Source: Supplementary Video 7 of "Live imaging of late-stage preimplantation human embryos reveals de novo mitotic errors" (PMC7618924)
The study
The authors electroporate donated human blastocysts with H2B-mCherry mRNA, which labels DNA in some but not all cells, film them by light-sheet microscopy, and segment and track the nuclei semi-automatically to study cell division and cell position before implantation.

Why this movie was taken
It follows labelled nuclei in one embryo, human embryo 1, from early to late blastocyst (about 5.5 to 6.5 days after fertilization). Top left: H2B-mCherry nuclei (white), a masked 2D projection. Bottom left: the segmentation; each colour is a computer label kept along a track, not a cell type. Middle: number of nuclei detected against time in minutes. Right: the lineage tree, drawn as time passes; the legend gives blue for trophectoderm (TE, outer placental progenitors), red for inner cell, and an asterisk for apoptosis. Cell type is assigned by position. Images were taken every 15 min; the plot axis runs to about 1,500 min. The paper gives 30 µm for the scale bar in the matching figure.

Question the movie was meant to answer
Where do labelled cells and their daughters end up in the blastocyst, and how does the number of labelled nuclei change over time?

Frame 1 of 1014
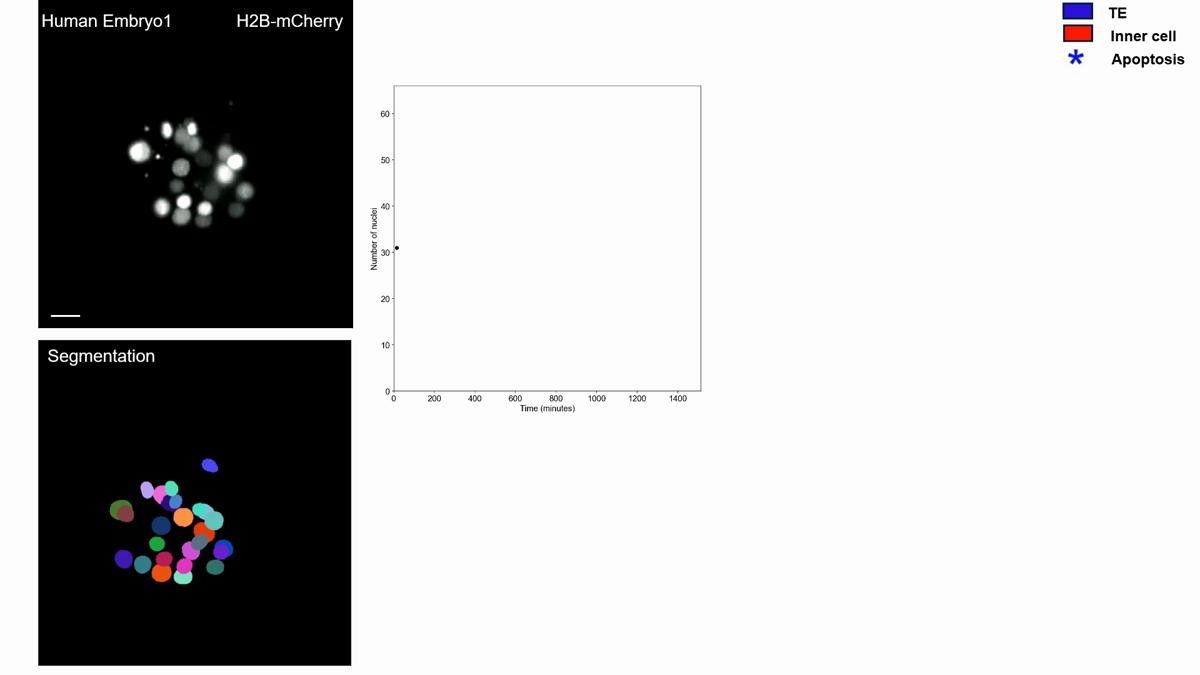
A human blastocyst at this stage has two main populations. The trophectoderm is an outer epithelium that seals the embryo and pumps ions inward, so that water follows and inflates the cavity; it later contributes to the placenta. The inner cells it encloses give rise to the epiblast, which forms the fetus, and the hypoblast. Both populations grow by mitosis and lose some cells by apoptosis. Electroporated mRNA is translated into H2B-mCherry, which joins the nucleosomes, so each labelled nucleus can be followed through division and its daughters placed as outer or inner. Delivery probably favours the exposed outer cells.

At the start, the count is 31 labelled nuclei, a minimum for the embryo's cell number because unlabelled cells are invisible. Most are smooth and round, as expected in interphase, and they spread over roughly 130 µm with dark gaps that may hold cavity or unlabelled cells. Their brightness differs widely, probably because cells took up different amounts of mRNA, although chromatin compaction also raises signal. A few small, intense nuclei could be condensed, but one frame cannot separate mitosis, early death and heavy labelling. Tiny specks near the nuclei may be DNA fragments. No lineage is drawn yet, and a flattened projection cannot by itself assign inner or outer position.

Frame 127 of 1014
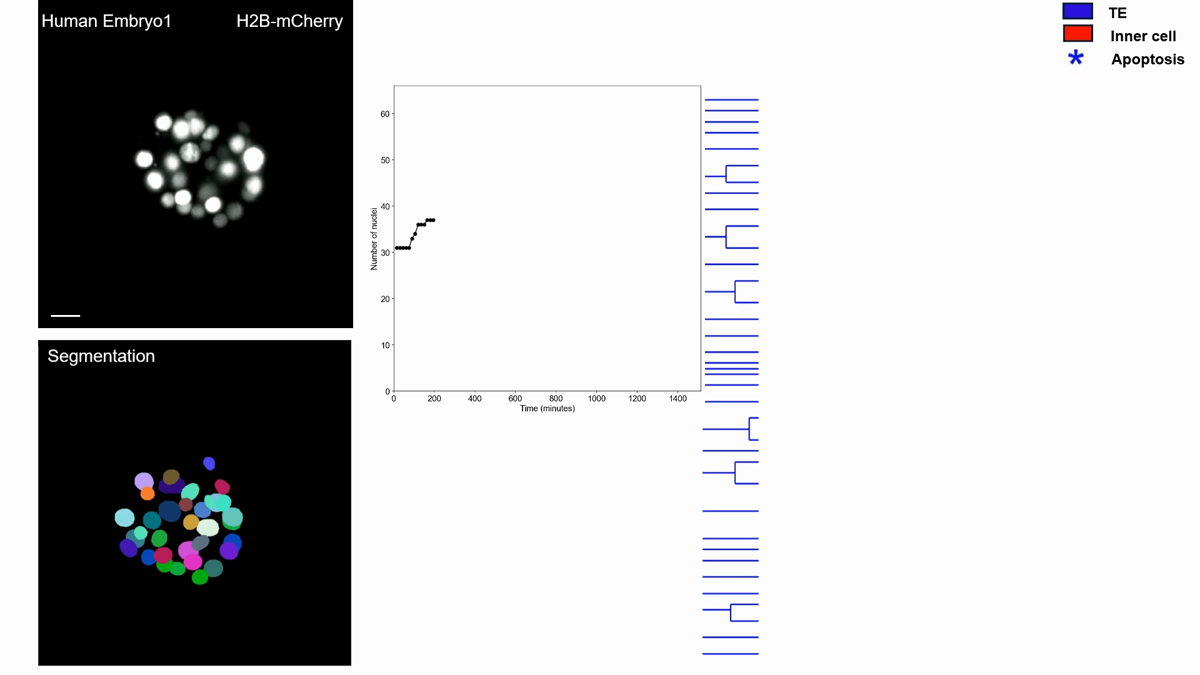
The trophectoderm is growing by mitosis. Six labelled cells divide in about three hours, which fully accounts for the rise from 31 to 37 nuclei. The count stays flat for the first 75 min or so, then climbs to 36 within about 45 min and gains one more near 165 min. The divisions are staggered, as expected if each cell keeps its own cycle, though this window is too short to judge whether the cluster reflects partial synchrony.

Every track, including all twelve daughters, is assigned to the trophectoderm, so no labelled cell has moved inside. This supports the earlier guess that delivery favours exposed outer cells. No apoptosis is marked. Because no division follows in the first hour, the small intense nuclei at the start were probably heavily labelled rather than mitotic.

Many nuclei now look brighter, probably because translation is still adding H2B-mCherry. They span about the same width, so the embryo shows no clear expansion yet.

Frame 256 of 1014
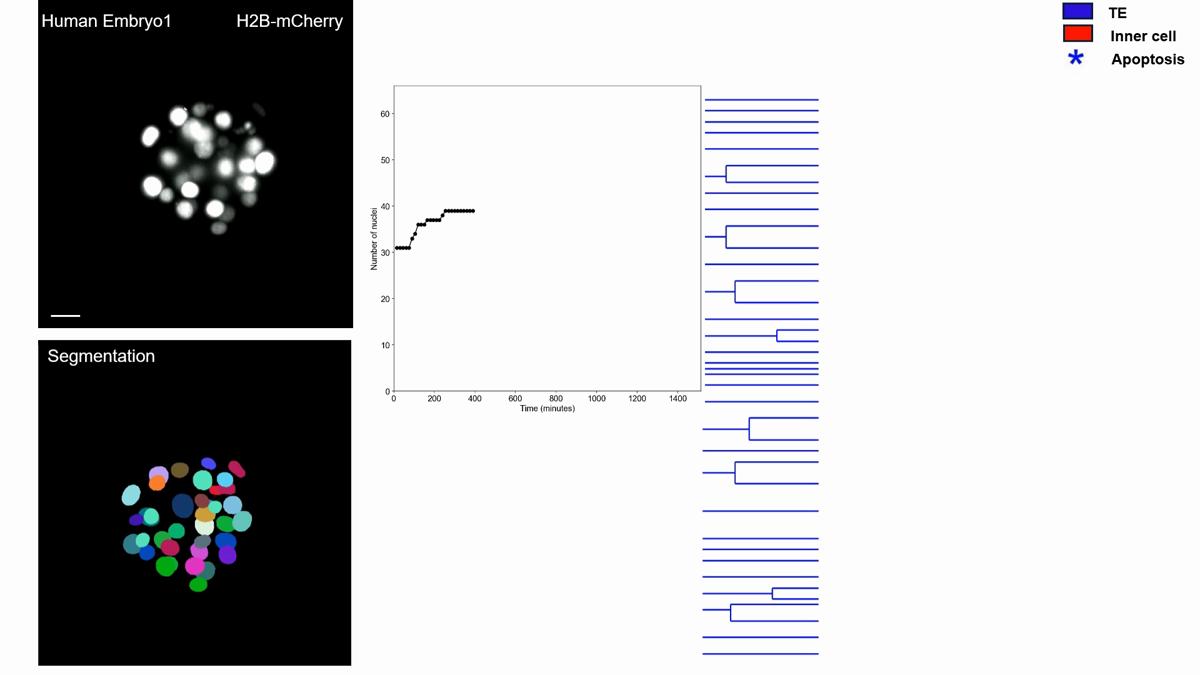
Trophectoderm growth slows, and one of its divisions looks abnormal. Two more outer cells divide, near 240 and 255 min, taking the count from 37 to 39, where it holds to about 390 min. With no apoptosis marked and no nuclei lost, the plateau means a lull in division.

The daughters of the 240 min division never form round nuclei. One becomes a cluster of several small bodies that persists for over two hours; the other is a compact bright body that fades. Chromosomes scattered in a faulty mitosis, each forming its own small nucleus, would look like this, as would early apoptotic fragmentation. The compact body already glowed beside the mother before the split, so its tracking is uncertain. The 255 min division gives two ordinary round nuclei.

Eight of the 31 founders have now divided once and no daughter has divided again. Growth from 31 to 39 in 6.5 h corresponds to a doubling time near 20 h. The earlier burst could reflect partial synchrony, but so few events would also cluster by chance. All four new daughters are assigned to the trophectoderm. The nuclei spread only slightly wider, so cavity expansion is uncertain.

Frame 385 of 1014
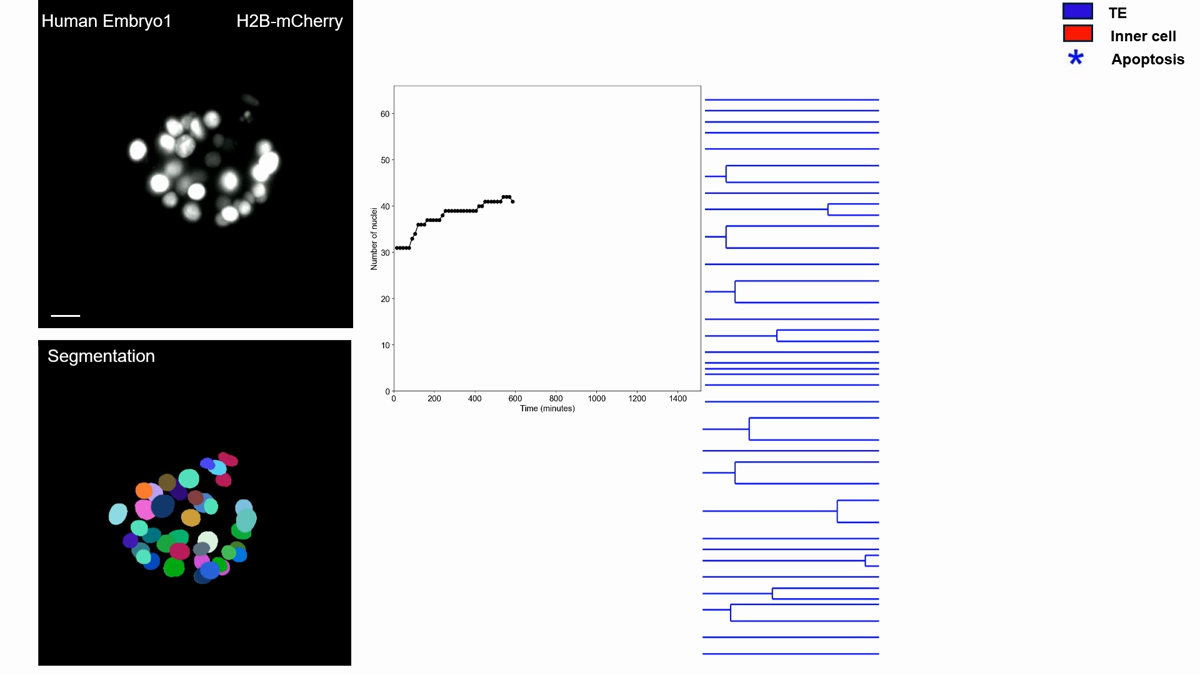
The trophectoderm leaves its lull and resumes dividing slowly, with new nuclei counted at about 420, 450 and 540 min, raising the count from 39 to 42. Near 405 to 435 min two neighbouring outer cells are in mitosis: one bright nucleus elongates and splits, while a dimmer one turns granular and then forms a narrow, condensed plate. Near 550 min two small, intense neighbours are probably new daughters.

The 450 min branch is probably given to the wrong mother. The bright nucleus drawn as dividing stays round and just as bright, and its supposed daughter is as dim as a neighbour that was already there; the dim cell with the plate is the likelier parent. The number of births can still be right, but later cycle lengths in this lineage are unsafe.

Eleven of the 31 founders are recorded as divided, and no daughter has divided again, even those more than eight hours old. Doubling is now about 22 h. All six new daughters are assigned to the trophectoderm.

At about 585 min the count falls to 41, while 42 branches are still drawn and no apoptosis is marked. A death not yet drawn and a missed nucleus are both possible.

The nuclei now outline more of a ring around a darker interior and span about 14% more in one direction only. Cavity inflation would stretch the epithelium, but rotation or deformation remains possible.

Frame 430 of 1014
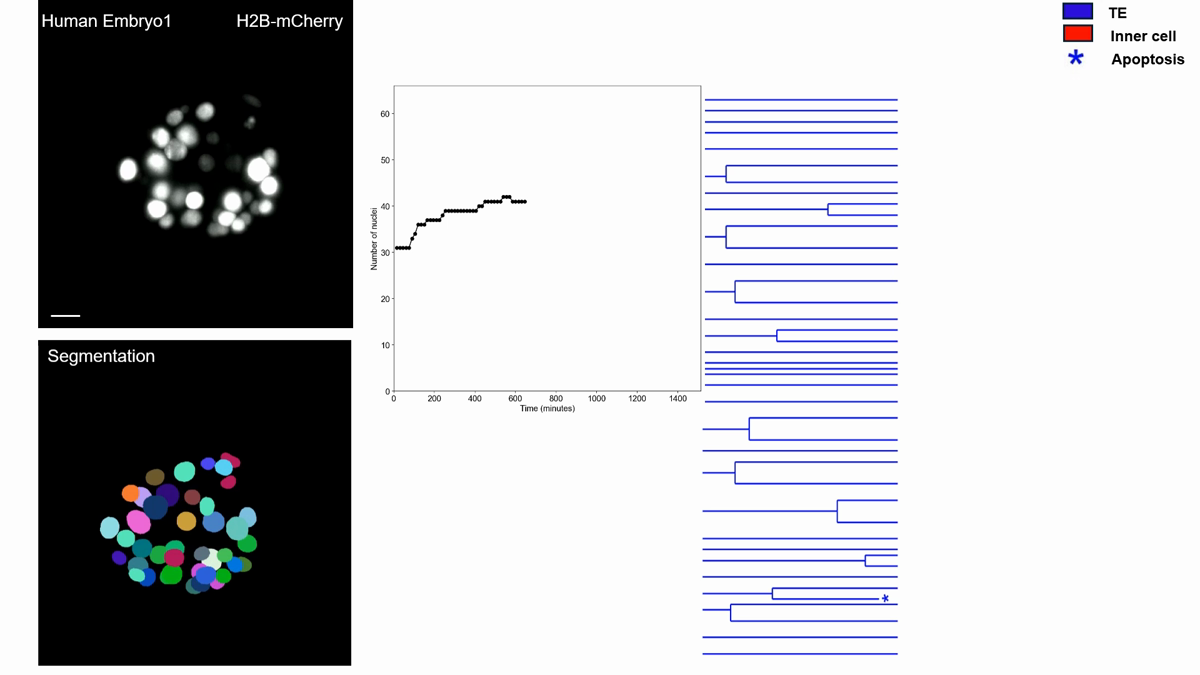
The trophectoderm loses its first labelled cell to death. One daughter of the division near 240 min is now marked apoptotic, and its branch ends at about 585 to 600 min, roughly six hours after birth; this accounts for the fall from 42 to 41. Its label had shrunk to a small, faint body before it vanished. Its sister continues as a branch, but as a cluster of small bodies that draws together into one small, lobed nucleus. Both products of this division therefore look abnormal, which favours a shared fault such as chromosome missegregation over a trigger in one cell alone, although no marker here tests the cause.

The count then holds at 41 to about 645 min, with no new divisions and all remaining branches still outer.

The ring of nuclei widens by about another 5 to 8%, moving outward on both sides around a clearer dark interior. Gradual spreading in this way strengthens the case for cavity inflation stretching the epithelium, since no cells were added, though rotation could still contribute.

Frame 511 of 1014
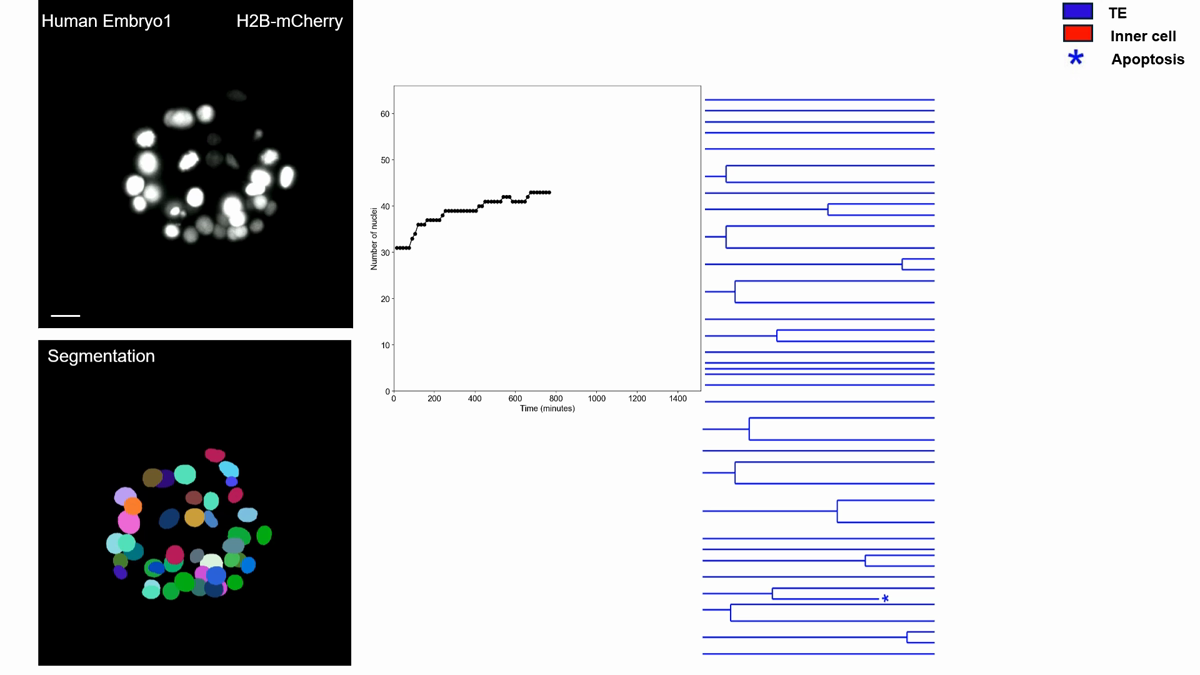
The trophectoderm makes up its loss and grows slightly. Two more outer founders divide within about 15 to 30 min of each other, around 660 to 675 min, taking the count from 41 to 43, where it holds to about 765 min. In the outer layer, an irregular nucleus is soon replaced by two neighbours that move apart along the ring, probably one of these divisions oriented within the epithelium. All four new daughters are assigned outer.

Thirteen of 31 founders are recorded as divided, and no daughter has divided again. Doubling is now about 27 h, or about 25 h if the death is left out, so my earlier figures near 20 h were too fast to last.

One undivided-looking nucleus changes from mottled to compact and intense, suggesting chromosome condensation before mitosis, though early death can look similar. Elsewhere in the outer layer, small bright pieces appear at another nucleus from about 720 min. They could be apoptotic fragments or missegregated DNA, but no new death is marked.

The ring is about 6 to 7% larger along both axes, as much as in the last interval, with one brief dip in width near 720 min. Growth in both directions fits continued cavity inflation.

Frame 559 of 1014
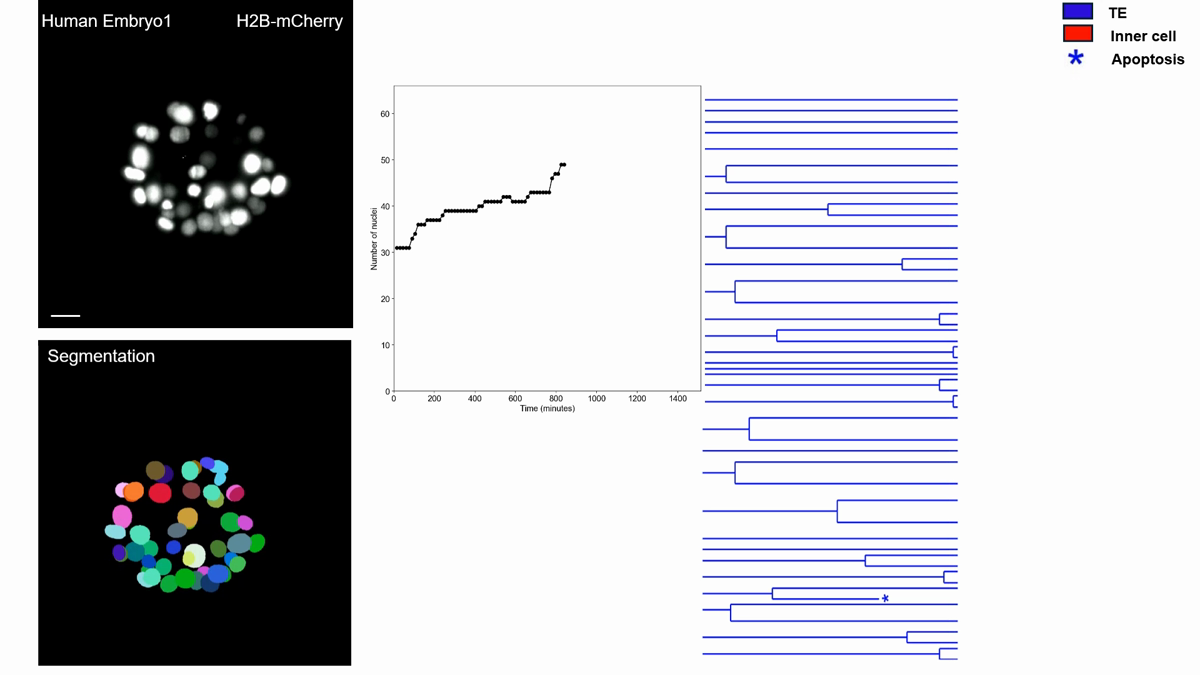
The trophectoderm enters its fastest burst of mitosis so far, and the embryo contracts as it does so. After about 90 min without a division, six outer founders divide within roughly 45 min: three near 780 min, one near 795 and two near 825. This fully explains the rise from 43 to 49 nuclei. The nucleus that had condensed before is among them, replaced by two that separate. With so many divisions close together, partial synchrony now looks more likely than chance. Founders born close together in earlier cleavages could share their timing, but their history is not recorded.

Nineteen of 31 founders are recorded as divided. No daughter has divided again, so this is not a second cycle of the first burst, and the oldest daughters already have cycles longer than about 12.5 h. The average doubling time shortens to about 21 h. All twelve new daughters are assigned outer, and no new death is marked.

Between about 780 and 825 min the ring shrinks by about 8% along one axis and 10% along the other. Shrinkage in both directions favours a partial loss of cavity fluid over rotation; human blastocysts are known to contract and re-expand in culture (PMC6334947). Many cells rounding up at once might loosen the epithelial seal, but that is a guess.

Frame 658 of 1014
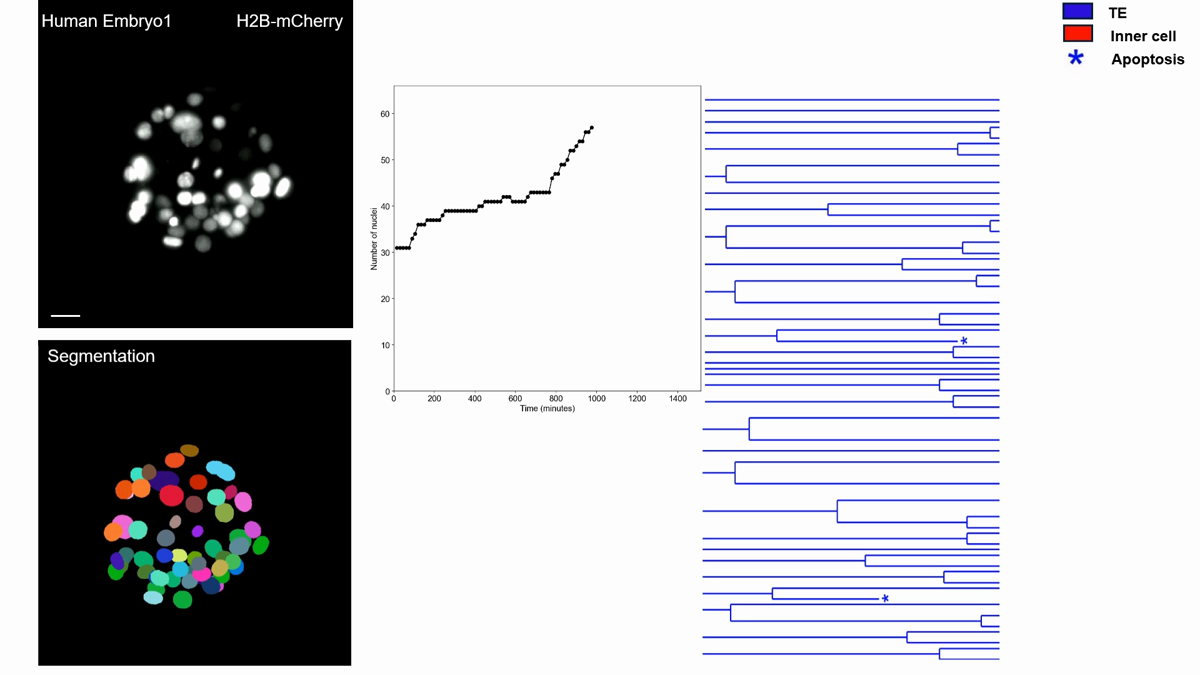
The trophectoderm's mitotic burst continues and reaches a second generation. Eight more outer-cell divisions are drawn between about 840 and 950 min, three by founders and five by daughters, the first daughters to divide again. Four of those five come from the burst near 90 to 120 min, giving cycles of about 13 to 14.5 h. The burst therefore mixes late founders with returning early dividers. The fifth shows a real mitotic figure near 855 min, but its drawn 7 h cycle is probably false: this bright nucleus did not visibly divide at the 450 min birth it is credited with.

A second apoptosis, near 855 min, ends a branch born around 255 min while its sister survives. Both recorded deaths thus trace to the two divisions of 240 to 255 min, perhaps by coincidence. Its label is lost among the crowded outer cells, and small bright fragments gather on their inner side soon afterwards, so it may be one source of them.

The count reaches 57 against 56 living branches. One granular, condensed nucleus narrows, then gives two small, separated ones, probably a fresh division not yet drawn. All branches remain outer. The nuclei spread about 20% along one axis but only about 4% along the other, consistent with cavity re-expansion plus some rotation.

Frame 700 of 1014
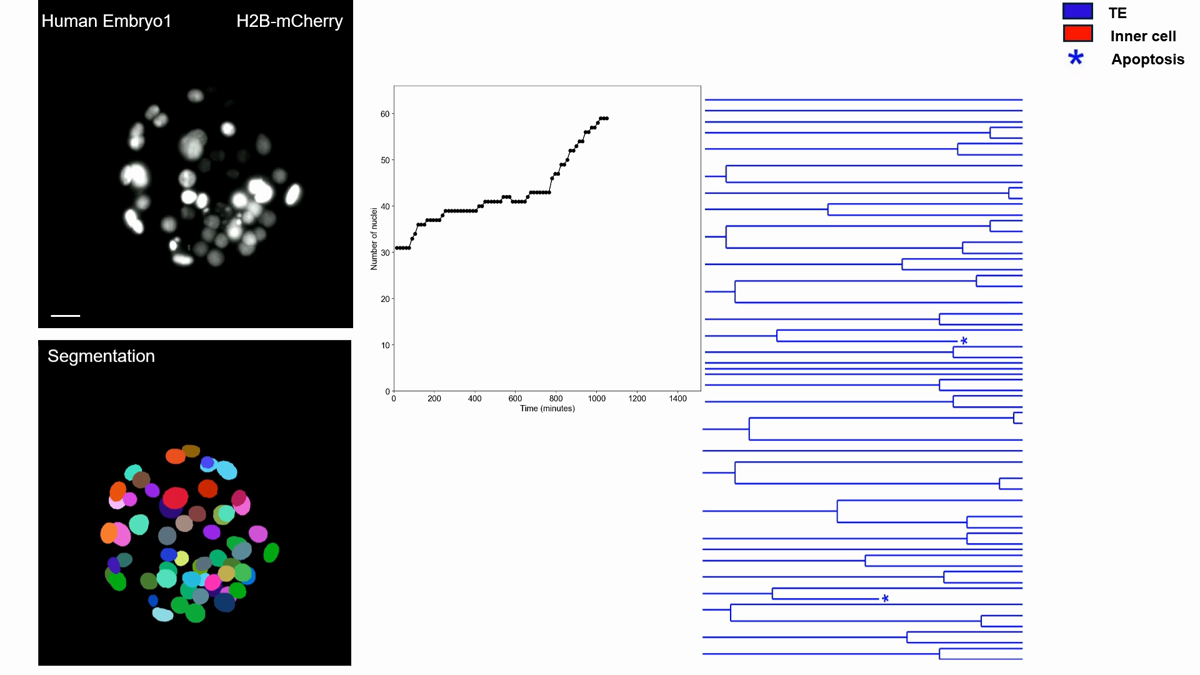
The trophectoderm's mitotic burst continues, then pauses. Three more outer cells divide between about 975 and 1,020 min, taking the count from 57 to 59, where it holds to 1,050 min. The first belatedly accounts for the extra nucleus in my last note, so count and living branches now agree.

Two of the dividing cells are daughters born near 120 and 165 min, giving cycles of about 14 h. This strengthens the case for the first mitotic wave returning. The third is a founder, yet eight of the 31 founders remain undivided after 17.5 h. Cycle length therefore varies, and those cells may be slow or arrested. Overall doubling shortens to about 18 to 19 h.

All branches remain outer and no new death is marked. Small bright fragments keep gathering on the inner side of the crowded outer cells. The nuclei spread roughly 8 to 9% along both axes and stay spread, which favours cavity inflation stretching the epithelium over rotation alone.

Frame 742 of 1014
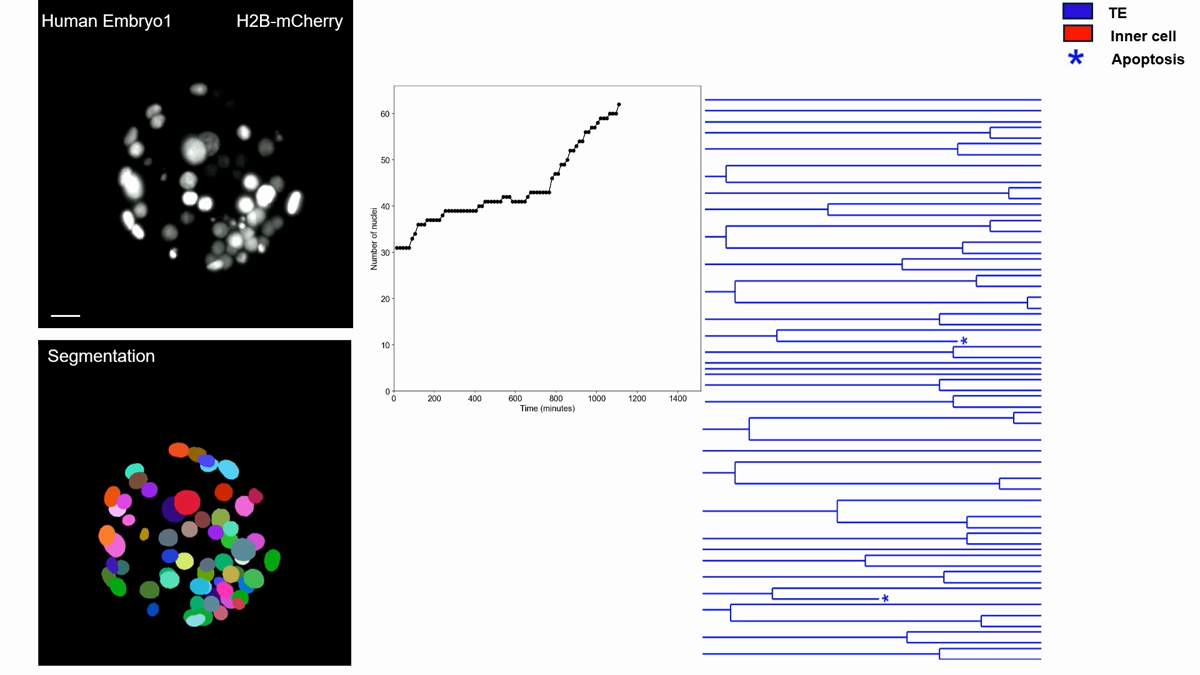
The trophectoderm resumes mitosis after its pause, and its labelled cells have now doubled, from 31 to 62 in about 18.5 h, despite two deaths. One division near 1,065 min brings the count to 60. It then holds for about 30 min before two more nuclei appear near 1,110 min.

The first dividing cell is a daughter born near 120 min, so its cycle lasted about 16 h. Its sister divided after about 13 h, so even sisters with a shared history drift apart by nearly 3 h. That spread would blur the synchrony of the returning first wave.

The two later divisions are not yet drawn in the tree. In one, an outer-region nucleus shrinks, as condensing chromatin would, then gives way to two small, separated nuclei. In the other, a nucleus at the outer edge of the crowded region turns granular, forms a narrow plate near 1,095 min and is replaced by a small pair.

All drawn branches remain outer, with no new death. The ring stays spread with little further widening, consistent with a cavity that remains inflated.

